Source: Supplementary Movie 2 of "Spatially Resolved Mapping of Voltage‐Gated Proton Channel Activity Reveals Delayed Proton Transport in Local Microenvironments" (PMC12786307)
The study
The authors express the proton channel Hv1, fused at its C-terminus to the pH-sensitive fluorescent protein pHluorin, in E. coli BL21 (DE3). They use fluorescence imaging to study where the channels are, how many there are and how they respond to voltage and pH.

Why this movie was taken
It belongs to the part of the work that tries to count fluorophores, and so channels, in each fluorescent spot. One E. coli cell, immobilised on a polylysine-coated coverslip in 100 mM HEPES, pH 7.5, is lit continuously with a 488 nm laser (about 1.70 mW). Single greyscale panel; brightness is raw Hv1-pHluorin fluorescence, not a pH ratio image. No voltage stimulus is mentioned for this movie. Inverted microscope, 150× oil objective, EMCCD camera, room temperature. Exposure 50 ms per frame; 500 frames in the file; the true frame interval and playback speed are not stated and no clock is printed. Scale bar 2 µm.

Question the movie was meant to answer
How does the fluorescence of the cell and of its individual spots behave over time under continuous 488 nm illumination, and does this differ between places in the cell?

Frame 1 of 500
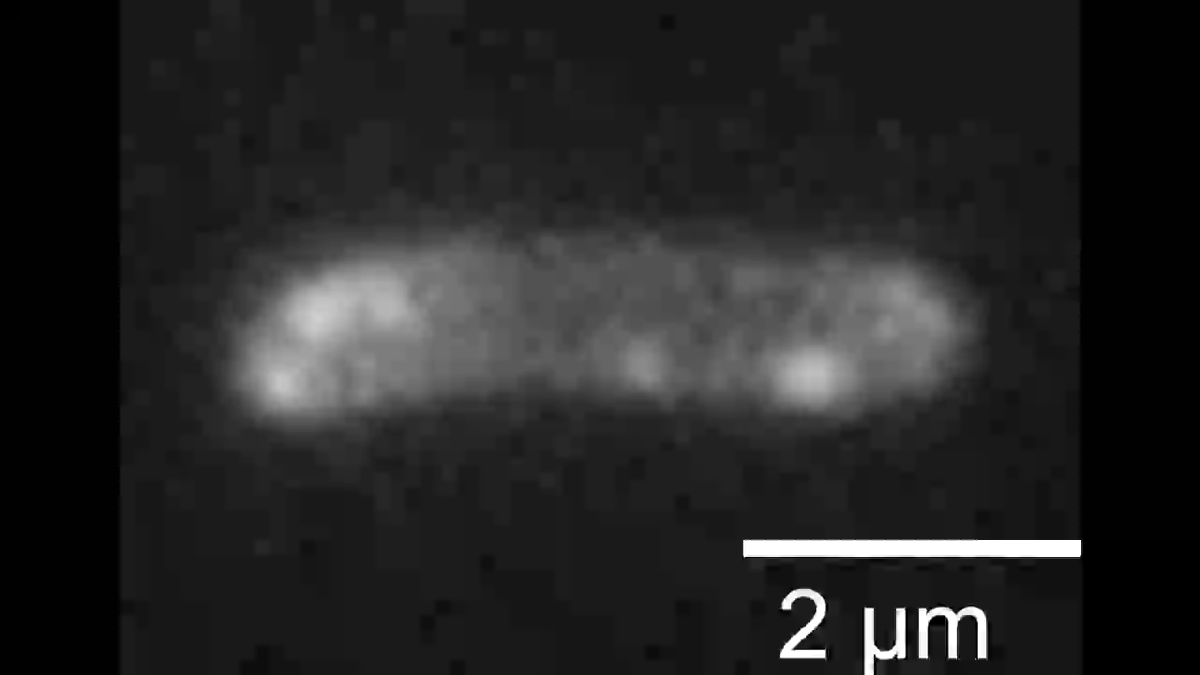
This E. coli cell carries Hv1, a voltage-gated proton channel foreign to it, in its inner membrane. In other work, Hv1 is usually a dimer whose two voltage-sensing subunits each conduct protons, opening on depolarisation and when the proton gradient favours outward flow. The C-terminus lies in the cytoplasm, so a correctly inserted channel holds its pHluorin there, where brightness depends on both the number of intact fluorophores and local pH. Continuous 488 nm light should progressively destroy the chromophores. In a spot with few of them, each loss could appear as a discrete step, allowing fluorophores to be counted; in a crowded spot the steps would merge into a smooth decay.

At the outset Hv1-pHluorin is unevenly distributed in this roughly 4.5 µm rod. One polar region holds an elongated bright patch with at least two maxima and a separate spot at the pole. A compact spot sits along the side wall near the opposite pole, and a fainter one near mid-cell. Weaker signal fills the rest, probably dispersed or out-of-focus channels. The bright foci probably contain many fusions, either membrane clusters or overexpression aggregates; one frame cannot separate these, nor exclude local pH differences. Little bleaching has presumably occurred yet.

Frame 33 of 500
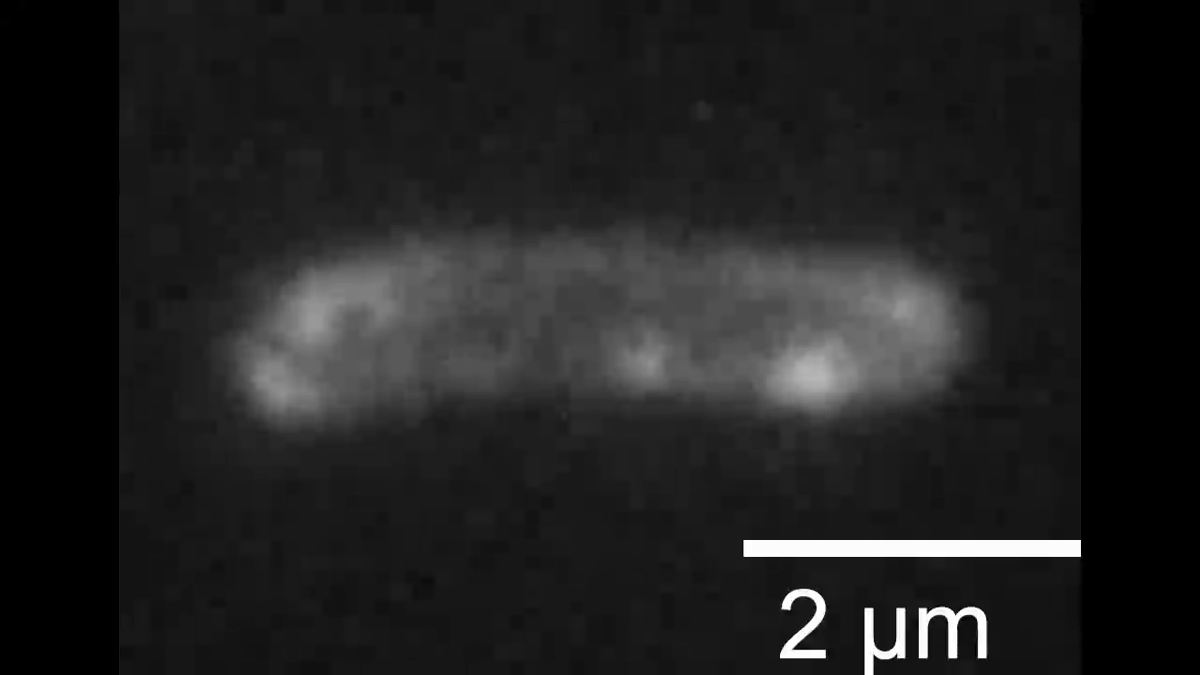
Hv1-pHluorin loses about an eighth of its whole-cell fluorescence, most probably because 488 nm light is destroying chromophores. The loss is uneven: the elongated polar patch has dropped by about a fifth and the pole spot by nearly as much, while the side-wall and mid-cell foci and the diffuse signal at their end have lost only about a tenth or less. The side-wall spot is now the brightest focus.

Part of this early difference is not bleaching. Within the first five or six frames the whole patch-bearing end, diffuse signal included, dims by about a fifth while the opposite end brightens slightly, and the patch partly recovers by about frame 15. Destroyed chromophores cannot brighten again, so the light reaching the two ends, the focus or the cell's tilt probably shifted; a local pH change is possible but would have to act oppositely at the two ends.

The main foci keep their positions, so these assemblies are not diffusing freely through the membrane over this interval, which fits large clusters or aggregates. The weaker signal now follows the cell edge somewhat more clearly, consistent with channels in the envelope. No single-fluorophore step is resolvable, as expected if each focus still holds many emitters.

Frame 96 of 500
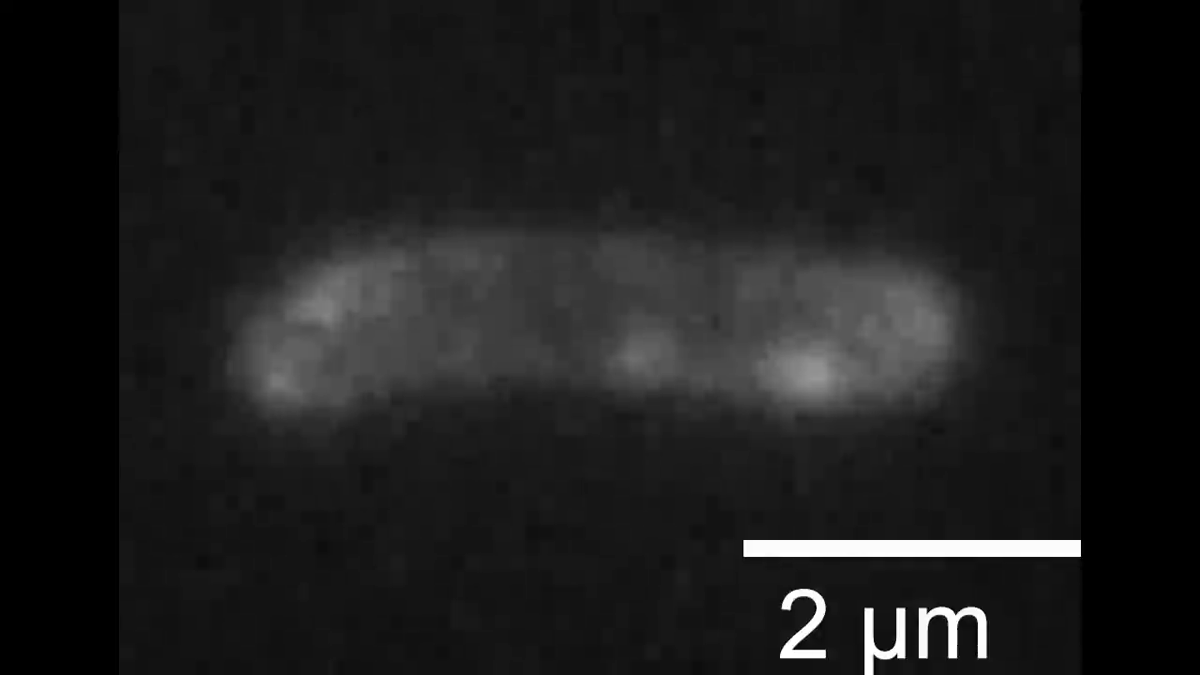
Hv1-pHluorin fluorescence declines across the whole cell, by about a fifth since frame 33, as expected if continuous 488 nm light is bleaching dispersed channels and clusters alike. The patch and pole spot lose more, nearly a third, and the patch's inner extension fades most, leaving a maximum near the wall. The side-wall focus loses about a fifth and the mid-cell focus slightly less, so the side-wall focus stays the brightest.

The diffuse signal shows the same gradient along the cell: relative to the start, the end holding the patch keeps a little under 60%, and everything from mid-cell to the opposite pole keeps roughly 70-75%. Foci and their surroundings therefore share the difference, which fits uneven light, focus or cell tilt better than a property of individual clusters. Exchange with unbleached channels is a weak explanation, because the entire cell appears illuminated, leaving no obvious reservoir. Cytoplasmic acidification could add to the dimming but should act on the whole small cell.

The surviving foci stay in place, supporting confined assemblies. Their fluctuating loss shows no clear single-fluorophore step.

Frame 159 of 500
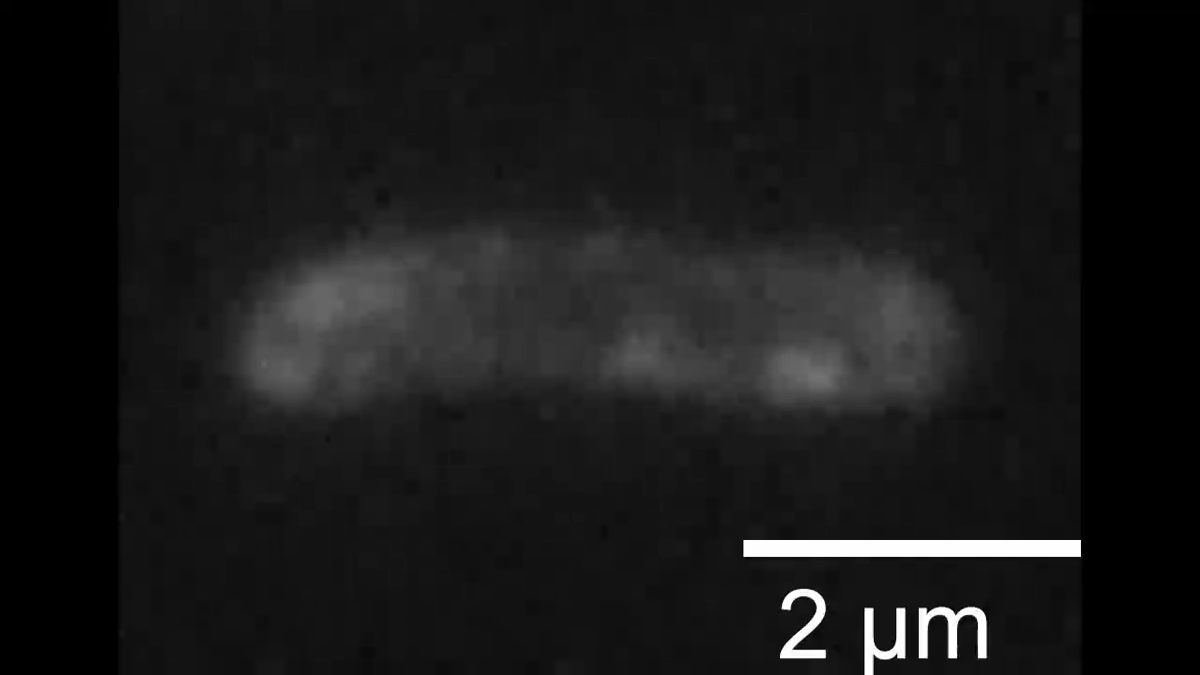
Bleaching of Hv1-pHluorin continues, with nearly a fifth of the whole-cell signal lost, and now falls mainly on the end that had held up best. The side-wall focus loses about a quarter. Much of this is a sharp fall over a few frames around frame 100, when its brightness above the local surroundings drops by about a fifth and does not return. That could include several chromophores lost close together, but the neighbouring pole and the whole cell dip a little too, so it cannot be read as a counted step.

The diffuse signal at that pole falls by about a third and the mid-cell focus by a fifth. At the opposite end the pole spot also loses a fifth, whereas the patch flickers widely with little net change. Its flicker is shared with the pole spot: both dip near frame 148 and rise again near 157.

Both ends and the foci now keep about half to three-fifths of their starting signal. Fixed uneven illumination would make the two ends diverge further, so their convergence points to light, focus or tilt changing over time. The shared rise and fall of two separate foci fits that too, better than independent blinking. All foci remain in place.

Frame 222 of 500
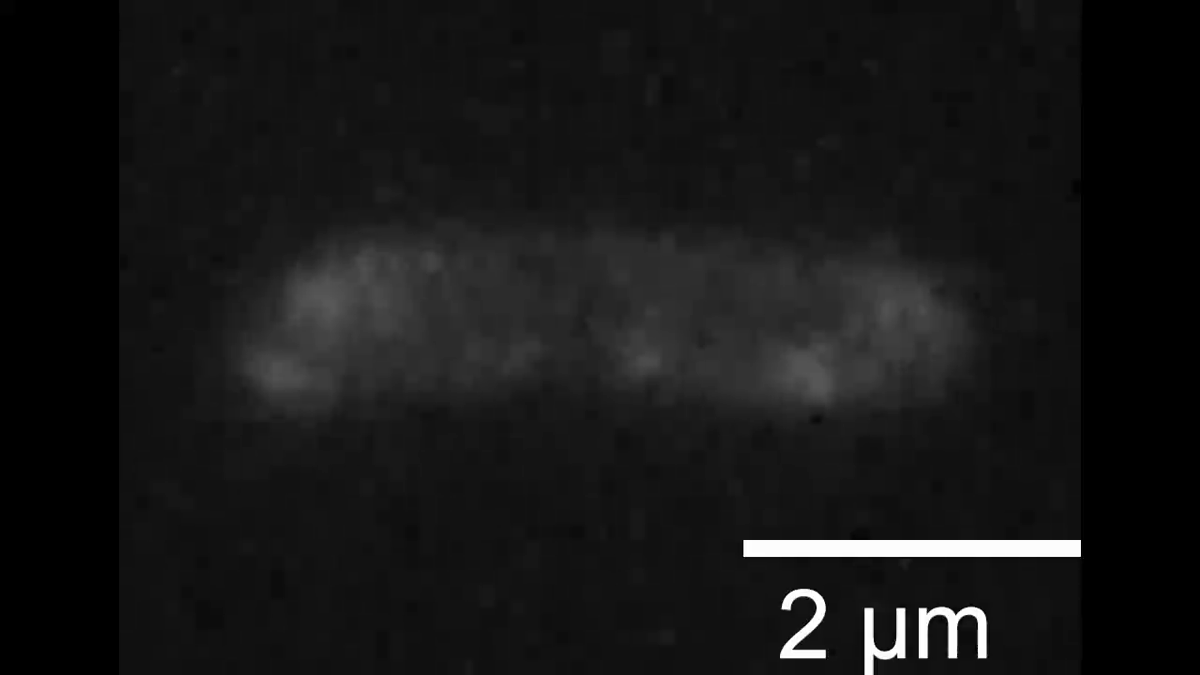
Hv1-pHluorin bleaches at an undiminished proportional rate: the whole cell loses another quarter of its signal, as do the patch, pole spot, side-wall focus and mid-cell focus. Each keeps about 40% of what it started with, so the clusters are bleaching much alike. The absolute fall is smaller only because less is left.

Within this shared loss, the two ends trade brightness. Around frames 190 to 200 the patch is dim while the side-wall and mid-cell foci are relatively bright. Between about frames 208 and 213 the side-wall focus falls by about a fifth, the mid-cell focus and the diffuse signal beside them fall with it, and the patch brightens slightly. A sharp loss shared by separate foci and the membrane between them cannot be one cluster's chromophores bleaching. A change in light, focus or tilt along the cell, on top of bleaching, is the likelier cause. Photon noise or independent blinking would not link distant sites in this way.

Such shared drops could be mistaken for steps when fluorophores are counted. The mid-cell focus is faint but still detectable, and all foci remain at their original sites, so the assemblies still appear confined.

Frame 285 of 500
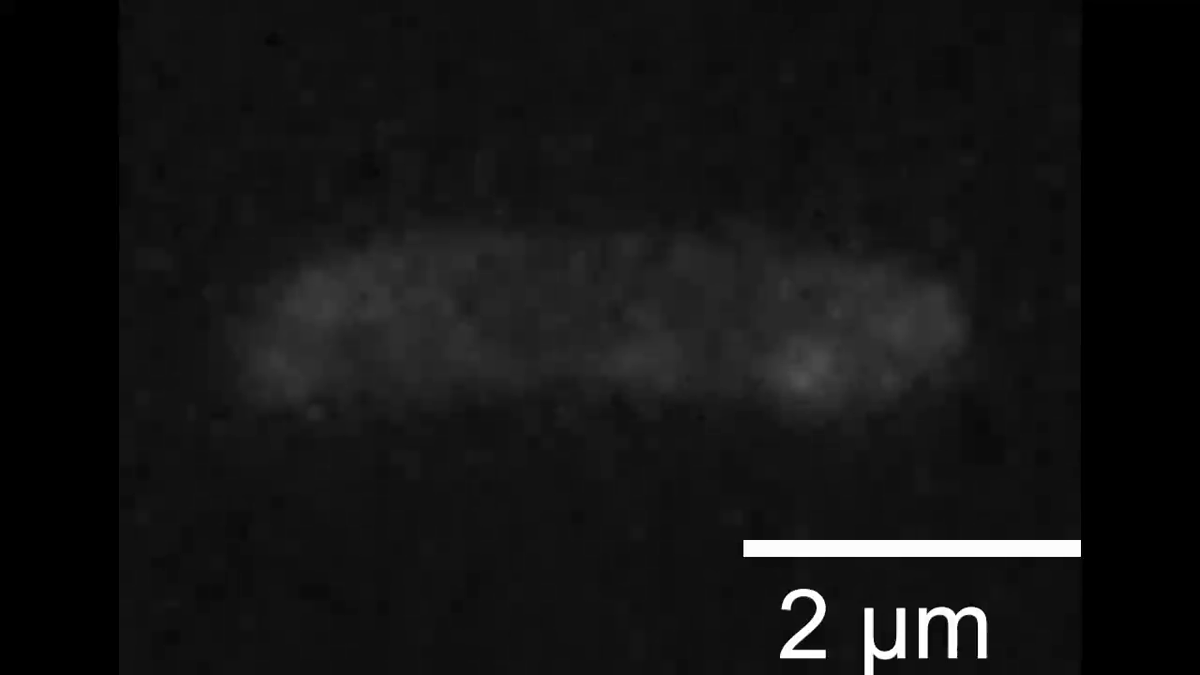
Bleaching takes another quarter of the whole-cell signal, and the pole that faded first is hit hardest. Its Hv1-pHluorin patch and pole spot each lose about two-fifths, against about a fifth for the side-wall and mid-cell foci. The patch is still distinct at frame 233, weakens afterwards, and by frame 275 barely rises above the surrounding signal.

Much of this happens between about frames 256 and 265, when patch, pole spot and the diffuse signal around them all drop by about a fifth or more while the opposite end hardly changes. One cluster losing chromophores would not dim its neighbours and the membrane between them, so that end of the cell as a whole probably received less light or moved in focus, on top of continued bleaching. A local pH change is less likely, because protons equilibrate quickly within so small a cell.

The side-wall focus flickers, stands out at frames 264 and 285, and is now the brightest focus by a clear margin, but it too is dimmer than at the start of this interval. The mid-cell focus flickers around its original site. Changes shared by whole ends of the cell would hide or imitate single-fluorophore steps.

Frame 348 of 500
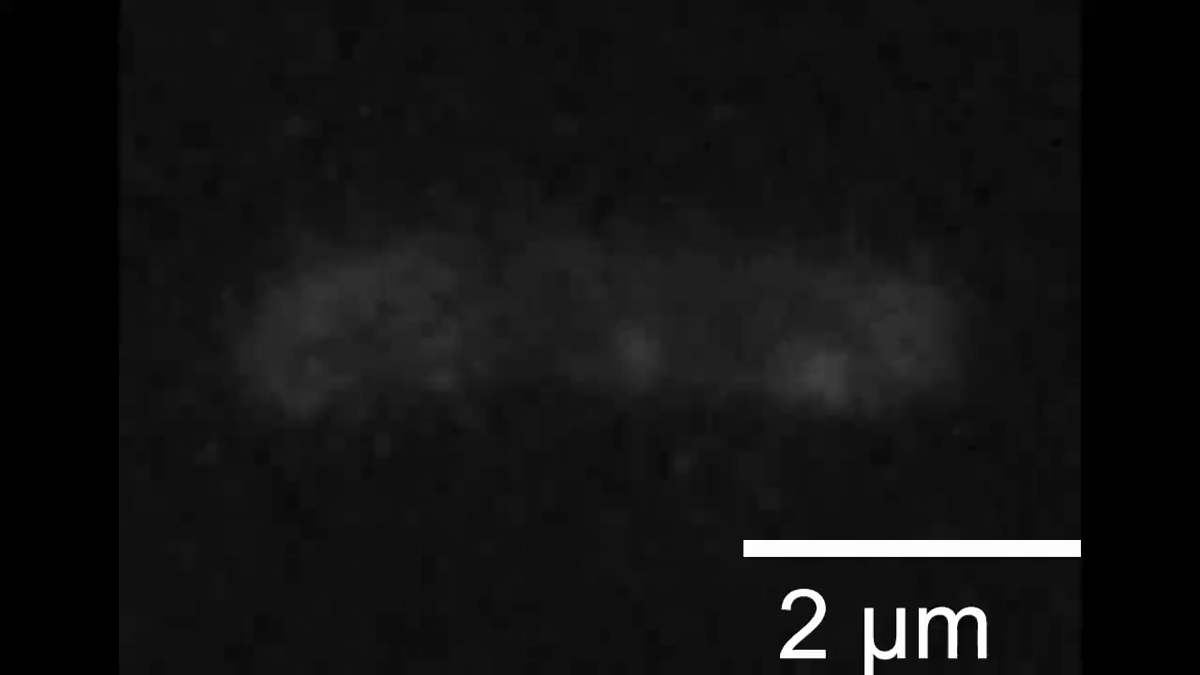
Hv1-pHluorin keeps bleaching, with whole-cell fluorescence down by nearly another fifth. The side-wall focus loses the most, about a quarter, yet remains the brightest. At the pole that faded first, patch and pole spot lose less, about a seventh, but already stand so little above their surroundings that they have largely merged into a dim haze with brief, weak local maxima. The two ends are again left with similar fractions of their starting signal, about a quarter.

The mid-cell focus dims by about an eighth and its height above the local signal hardly changes overall. It is distinct at frames 306 and 348 because the surroundings have faded too, so its clarity need not mean newly arriving channels.

This initially faint focus now stands out better than the brighter polar patch, so starting brightness alone does not set how long a cluster stays visible. Changing light or focus along the cell could explain that, as could slower bleaching inside some assemblies. The side-wall focus changes apparent shape between samples but keeps its place, more consistent with noise than with channel movement. No single-fluorophore step can be resolved.

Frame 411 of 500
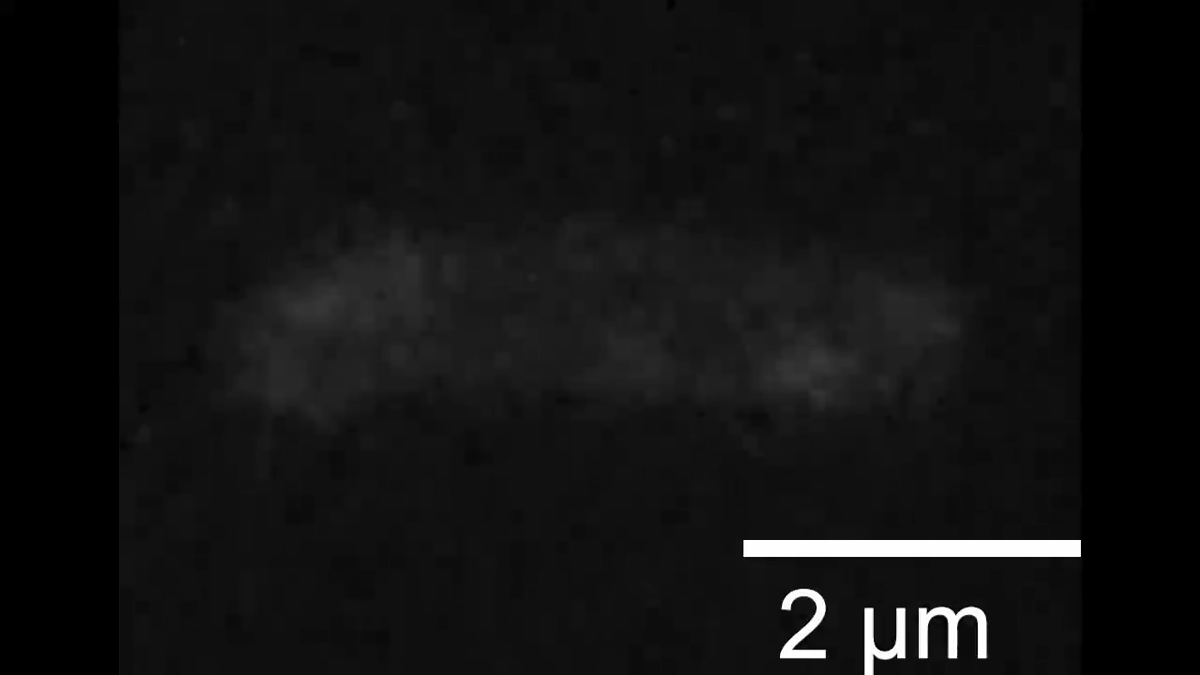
Hv1-pHluorin loses another fifth of its whole-cell fluorescence, about the same proportion as in earlier intervals of this length, so bleaching is still proceeding and has not reached a floor. The side-wall focus falls by about a sixth and the mid-cell focus by a fifth. The side-wall focus dips towards its surroundings near frame 401 and stands out again by about frame 404, so that dip was not permanent chromophore loss.

The pole spot behaves differently. It brightens by about a third after frame 337 and again near frame 400, when its height above the surroundings is roughly double its frame 337 value, although the patch and diffuse signal around it keep fading from about frame 346 to 391. The brightening lasts many frames, longer than photon noise should, and dims again by frame 411. Reversible blinking within the cluster, a small local focus change, or a few channels arriving could each produce it; the movie cannot choose. The patch itself is recognisable along the wall again at frame 411.

These returns occur at the original sites, so the assemblies had not dispersed or fully bleached but sat near the detection limit. Such reversals make the remaining bleaching steps hard to count.

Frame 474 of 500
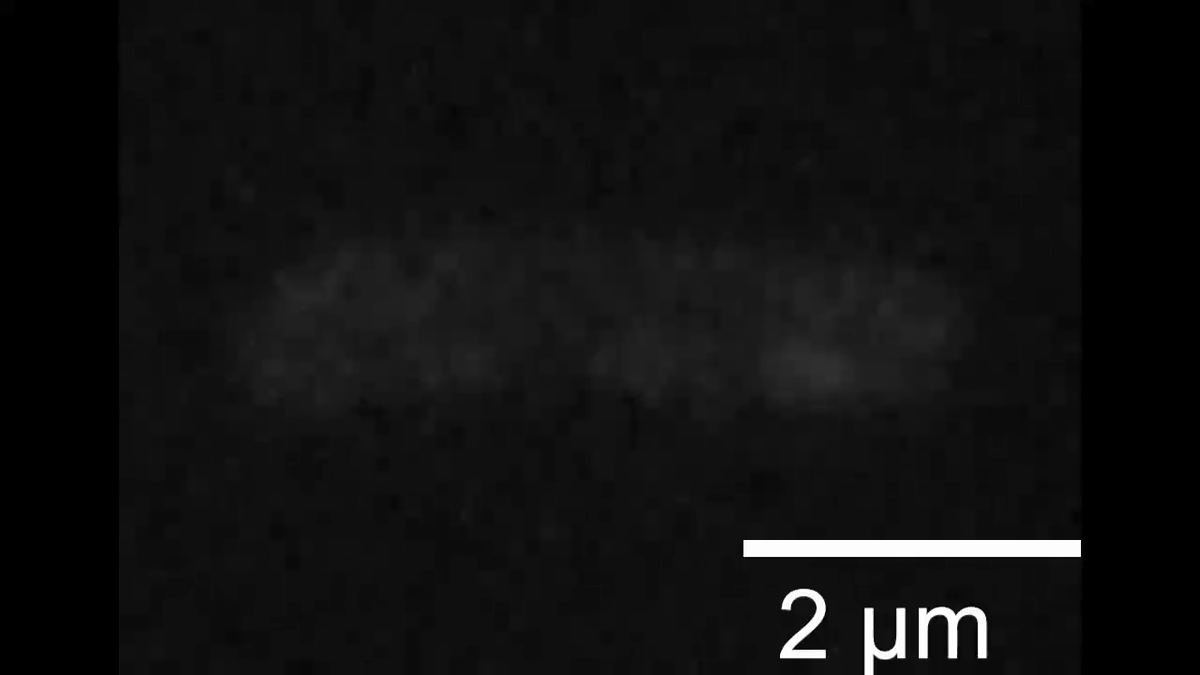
Bleaching of Hv1-pHluorin continues at much the same proportional rate, taking about a sixth of the whole-cell signal, and most of it comes from the pole that faded first. That end loses nearly a third, but part of this is a quick fall just after frame 411, when patch and pole spot were in a bright spell. The patch still forms a compact maximum at frames 432 and 443 and is a weak haze from 453 to 474, though it still averages slightly above its surroundings, so it is not fully bleached.

The side-wall focus blurs at frame 432 yet stands out clearly at 474, with little net decline beyond flicker. It is now the only assembly well above its surroundings. The mid-cell focus comes and goes at its original site, loses about a seventh, and is broad but visible at 474.

Sites thus keep somewhat different amounts of signal after the same exposure, from about a ninth of the starting value at the pole spot to about a fifth at the side-wall and mid-cell foci; changing light or focus could explain that range. No drop can be told from flicker with confidence, and the dimming itself says nothing about channel gating.

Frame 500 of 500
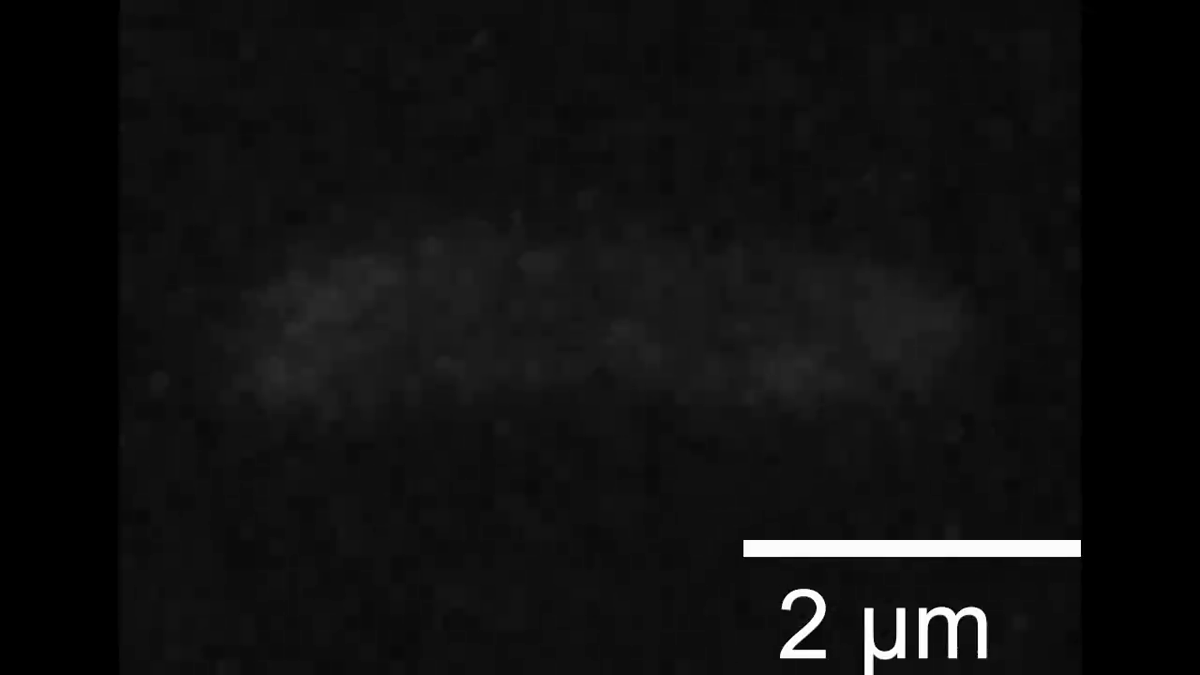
Hv1-pHluorin is still bleaching when the recording ends: the whole cell loses nearly a tenth over these 26 frames, as its earlier rate predicts. The side-wall focus stays the brightest through frame 491, despite a brief dip near frame 484 that reverses, then weakens in the last frames until it barely exceeds the opposite pole. The recording stops too soon to tell bleaching from a reversible dip. The pole spot brightens a little over the same frames, and the patch is recognisable along the wall at 487 and 500. The mid-cell focus still flickers at its site.

Over the whole movie the cell dims almost as a single exponential, falling to about one third in 250 frames and to about a sixth by the end, with no plateau. Dispersed and clustered channels, and both ends, finish at similar fractions. This fits one population of chromophores bleaching under much the same light, while slow swings in light, focus or tilt make one end lead and then the other. The foci hold their positions throughout, as confined assemblies should. Their lasting drops were often shared with neighbouring sites, so these traces give no secure channel count.

